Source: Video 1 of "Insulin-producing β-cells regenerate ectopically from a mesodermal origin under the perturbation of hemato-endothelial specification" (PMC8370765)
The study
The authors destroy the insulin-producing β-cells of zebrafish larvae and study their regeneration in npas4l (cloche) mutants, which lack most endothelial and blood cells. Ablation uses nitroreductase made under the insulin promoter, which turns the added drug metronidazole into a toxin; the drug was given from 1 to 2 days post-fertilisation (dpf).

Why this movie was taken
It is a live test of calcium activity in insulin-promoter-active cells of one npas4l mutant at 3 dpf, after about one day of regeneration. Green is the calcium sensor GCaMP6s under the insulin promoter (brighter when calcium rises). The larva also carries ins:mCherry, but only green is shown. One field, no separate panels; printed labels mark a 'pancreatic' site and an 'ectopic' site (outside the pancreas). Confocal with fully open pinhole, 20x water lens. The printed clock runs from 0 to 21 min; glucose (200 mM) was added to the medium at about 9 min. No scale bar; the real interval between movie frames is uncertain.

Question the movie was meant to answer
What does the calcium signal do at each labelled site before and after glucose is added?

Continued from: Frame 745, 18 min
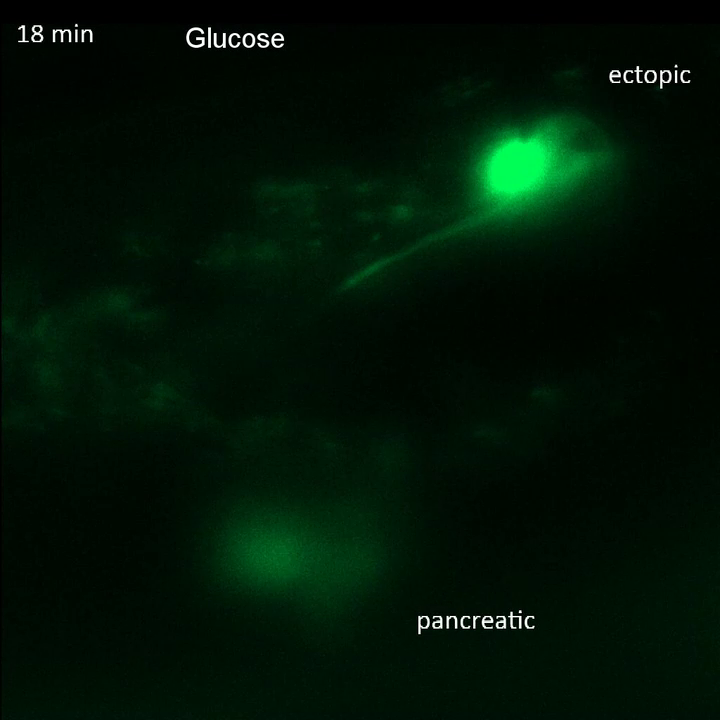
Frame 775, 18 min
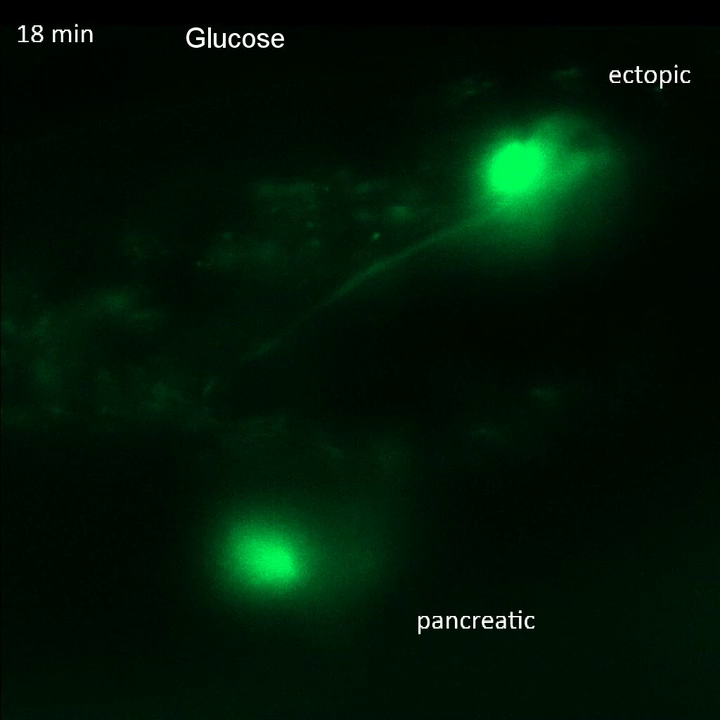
The pancreatic far group fires abruptly at the end of the interval, rising from a dim plateau to a bright GCaMP6s signal within one 8 s image while the cells beside it stay dim. So sharp an onset suggests a burst of calcium entry through newly opened channels. Its confinement again points to weak coupling within the site. Glucose may be sustaining these repeated bouts, though spontaneous firing still fits.

A second ectopic body joins the first. At about 18 min a diffuse glow, probably from a deeper cell, rises on the group's pancreas-facing side and strengthens over about 30 s, on that side only, so it is more than glare from the saturated cell. That cell keeps its calcium high, a plateau rather than a brief spike, though saturation could hide oscillations. As the new glow rises, faint segments appear that carry the process line on to the flecks. They run slightly to one side of the first process, so they may be a second process filling with calcium along with the deeper body; nearby specks sharpen too, so refocusing may help. Such long processes are unusual for a β-cell: most filopodia of early zebrafish β-cells stay under 9 µm (PMC5818004), whereas these span several cell bodies. A neuron-like identity remains possible, so high calcium alone does not establish β-cell function.

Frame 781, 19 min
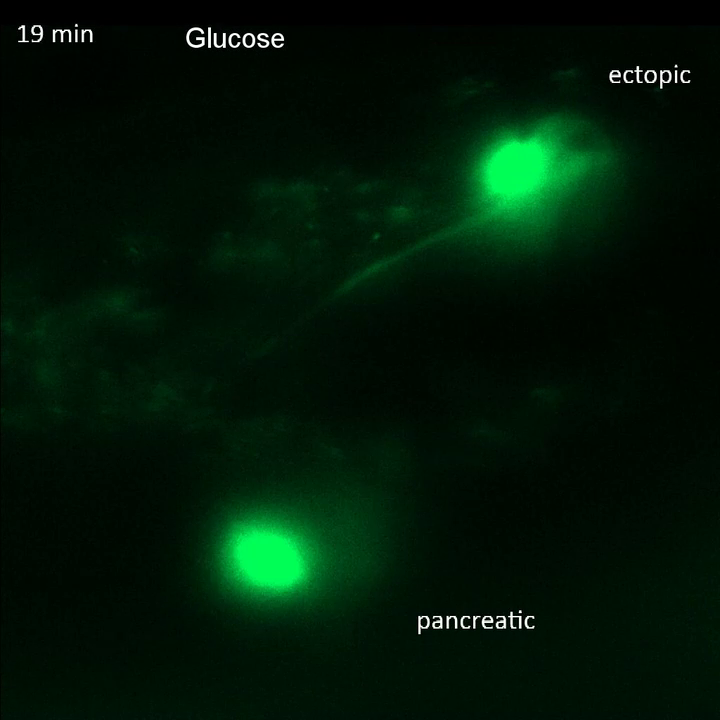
The pancreatic far group keeps driving its calcium up without a pause, and within one more 8 s image GCaMP6s saturates. A moment earlier signal was strongest at one edge; now the whole group is bright. More calcium channels probably open in cells already active, or the rest of the group is recruited, but saturated glare hides which. The cells beside it gain only a faint halo, so firing still looks confined to this group.

The central ectopic cell keeps its calcium plateau and the deeper body beside it stays bright. The far end of the process line fades while the nearer stretch stays visible and the flecks blur, which fits a focus shift better than retraction or a local calcium fall. That shift is too small to explain the pancreatic jump.

Both sites are now strongly active together about ten minutes after glucose. A shared glucose drive is plausible, but the ectopic cell fired first and single episodes can coincide, so this is not evidence of synchrony between the sites.

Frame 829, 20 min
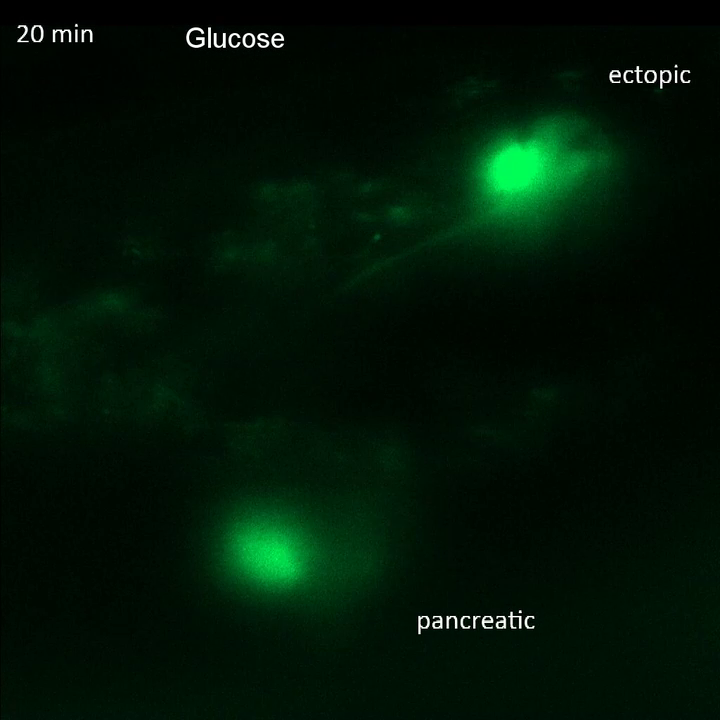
The pancreatic far group sustains its burst for about three quarters of the minute and then shuts it down. Its saturated area first grows by about half, peaking near 19 min, before the signal shrinks and drops faster toward 20 min, falling out of saturation but staying well above rest. Some of that growth may be glare, but calcium is probably still rising. Calcium channels are then probably closing while pumps clear the load. The early part of this fall could be hidden by saturation. The last strong signal lies along the edge facing the dim neighbouring cells, which may stay active longer or simply hold more sensor. Those neighbours never clearly fire, again favouring weak coupling.

The ectopic cells also begin to come down at the end. The central cell's saturated core contracts, its process dims, and the deeper body beside it loses part of its glow. The flecks stay about as visible, so falling calcium is likely, although the process's far end again comes and goes with focus. After about two minutes high, the plateau may be ending. Both sites declining together is suggestive, but one overlap does not show a shared drive.

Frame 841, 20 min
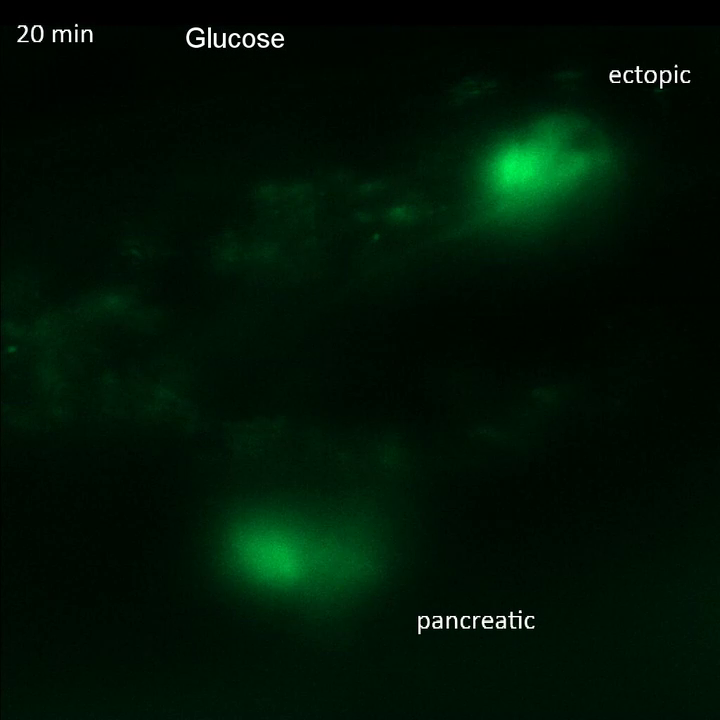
The ectopic central cell now ends its calcium plateau: over about 16 s its saturated GCaMP6s core shrinks and falls out of saturation, though still well above the early baseline. The deeper body beside it dims too, and the process fades almost completely over the same period. The flecks stay visible and some sharpen, so a general loss of focus does not explain the fall, although refocusing may help hide the thin process. Calcium entry is probably stopping while pumps clear the load. Saturation hides when the cell body began to fall, so whether the process cleared first cannot be judged. A plateau of about two minutes that then reverses looks like regulated excitation rather than the permanent calcium overload of a dying cell.

The pancreatic far group keeps losing calcium as the cells beside it, dim through its burst, rise by about a third. These opposite changes again suggest weak coupling, with activity passing between groups or arising independently. Glucose may sustain both sites, but each also fired before it was added, so these episodes cannot establish that.

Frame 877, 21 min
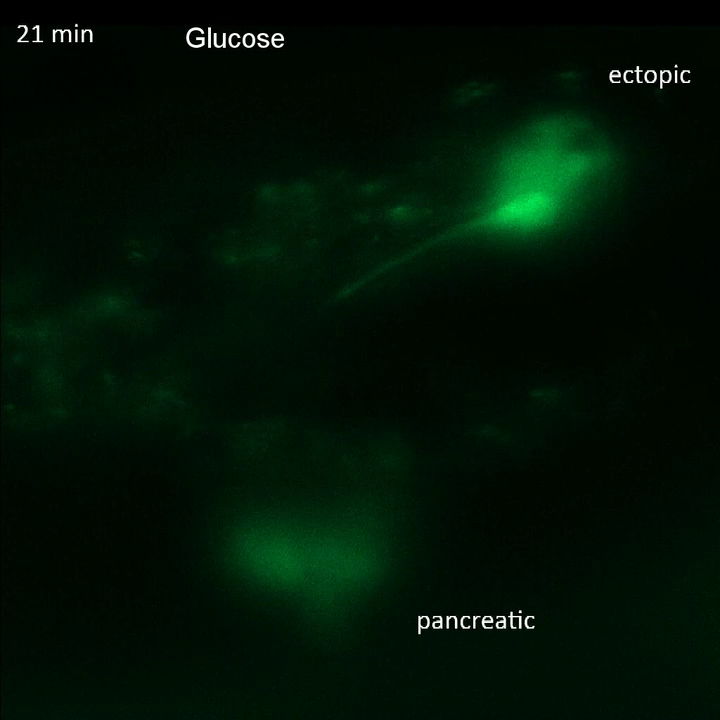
The ectopic group's pancreas-facing side fires about twelve minutes after glucose, apart from the old core. The group first finishes its decline, the old GCaMP6s core fading into its neighbours. Then a compact body at the base of a long process and the process itself brighten in the same 8 s image, and by 21 min the body is close to saturation. Refocusing cannot easily explain so local a jump while the flecks hold steady. Calcium seems to rise in body and process together; images 8 s apart cannot show which leads.

This process runs close beside the one that lit with the central cell, but on a consistently offset line, so each cell probably has its own. The body lies about where the deeper glow joined the earlier episode, so it is probably the same cell firing again.

In the pancreas, the far group's neighbour first completes a burst of its own, rising by about a third more until it matches the far group at just past 20 min, as that group falls. The two then decline together.

Repeated, strong ectopic firing late in the recording favours a delayed glucose response. The baseline was not silent, however, and one larva without a vehicle or osmotic control cannot exclude spontaneous or neuron-like activity.

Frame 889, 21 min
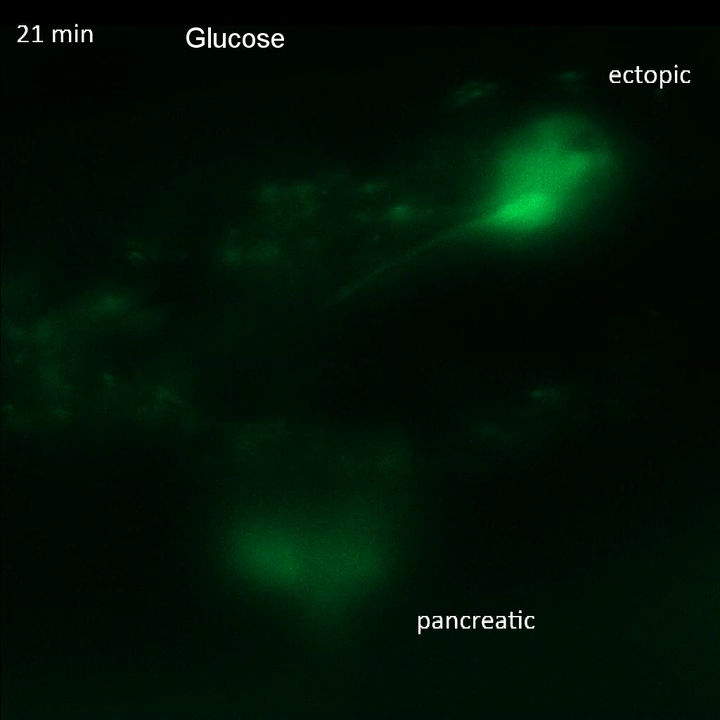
The ectopic body at the base of the process holds its calcium high as the movie ends, slipping only slightly, so its jump was not just a brief spike, while its process loses about half its signal within 16 s. Nearby flecks stay about as visible, so calcium may be clearing faster in the process, where thin geometry gives pumps more membrane per unit volume. A small focus shift remains possible, as before. The cells beside the dark gap brighten only slightly and briefly, again suggesting weak coupling.

The pancreatic cells continue a slow decline across both patches, with signal still above the early baseline and no new burst.

Overall, both sites fired before glucose: the ectopic cells in one small transient just before 4 min, the pancreatic cells in a clear burst near 7 min. Afterwards pancreatic cells kept firing in stronger, irregular bouts, and ectopic cells fired briefly at 14 min and strongly from about 17.5 min. Stronger activity at both sites supports glucose-linked excitability, delayed at the ectopic site, but calcium alone does not show insulin release.

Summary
Two groups of insulin-promoter-active cells report their excitability through GCaMP6s. In β-cells, glucose metabolism closes K-ATP channels, and depolarisation then lets in the calcium that triggers insulin release. Neither group was silent before glucose: a process-bearing part of the ectopic group gave one small transient just before 4 min, and two pancreatic groups fired half a minute apart from about 6.5 min. After glucose at about 9 min, when recording seems to have paused for about a minute, pancreatic activity became stronger and recruited more cells, with a peak at 10 min and a trough near 12. Irregular bouts followed at about 13, 14 and 16 min, then a saturating burst in one group at about 19 min and a smaller one in its neighbour at 20. Neighbouring groups often fired out of step, which suggests weak coupling.

An ectopic cell beside a dark gap fired briefly at 14 min. From about 17.5 min a central ectopic cell held high calcium for about two minutes, joined by a deeper body at 18 min, and both recovered. By 21 min a body at about the deeper one's position fired at the base of its own process. The recoveries suggest regulated excitation rather than calcium overload in dying cells. Glucose probably promoted activity at both sites, but calcium does not show insulin release.

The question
The movie answers this partly. It clearly shows the calcium pattern at each site, but does not establish glucose as its cause. Pancreatic cells were dim at 0 min, fired before glucose (7–8 min), and fired more strongly afterwards (10 and 19 min), with returns to near baseline (14 and 21 min). Ectopic cells gave one small transient before glucose (just before 4 min), none clear for about five minutes after it, a brief one at 14 min, then strong firing at 18–19 and 21 min. Activity at both sites is greater after glucose, which supports glucose-responsive excitability, but one larva with firing beforehand and no osmotic or vehicle control leaves spontaneous activity possible.

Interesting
1. The active ectopic cells include some with long, thin processes that brighten with their cell bodies, once before glucose. Two nearly parallel processes seem to belong to different cells. This could mean a neuron-like identity, or insulin-expressing cells with an unusual shape; early zebrafish β-cells usually extend only short filopodia (PMC5818004). The processes are clear; identity is uncertain. Sectioned imaging of ins:mCherry, single-cell labelling, and staining for insulin, β-cell and neuronal markers would test this.

2. Pancreatic groups fire separately. Regeneration may leave cells poorly coupled, but isolated adult zebrafish islets are also weakly coupled (PMC6546968), and glucose arriving outside the blood evokes asynchronous responses in normal larvae (PMC6300091). Asynchrony is well supported, its cause is not. Fast optical sectioning, gap-junction dye transfer and unablated mutant and wild-type controls would distinguish these.

3. Strong ectopic firing comes late and mostly cell by cell. Slow glucose delivery, immature metabolism or chance could explain this; confidence is low with a handful of events. Repeat larvae with mannitol controls, a fluorescent glucose tracer and longer baselines would test the delay, while diazoxide, which opens K-ATP channels, should block firing if the β-cell pathway drives it.

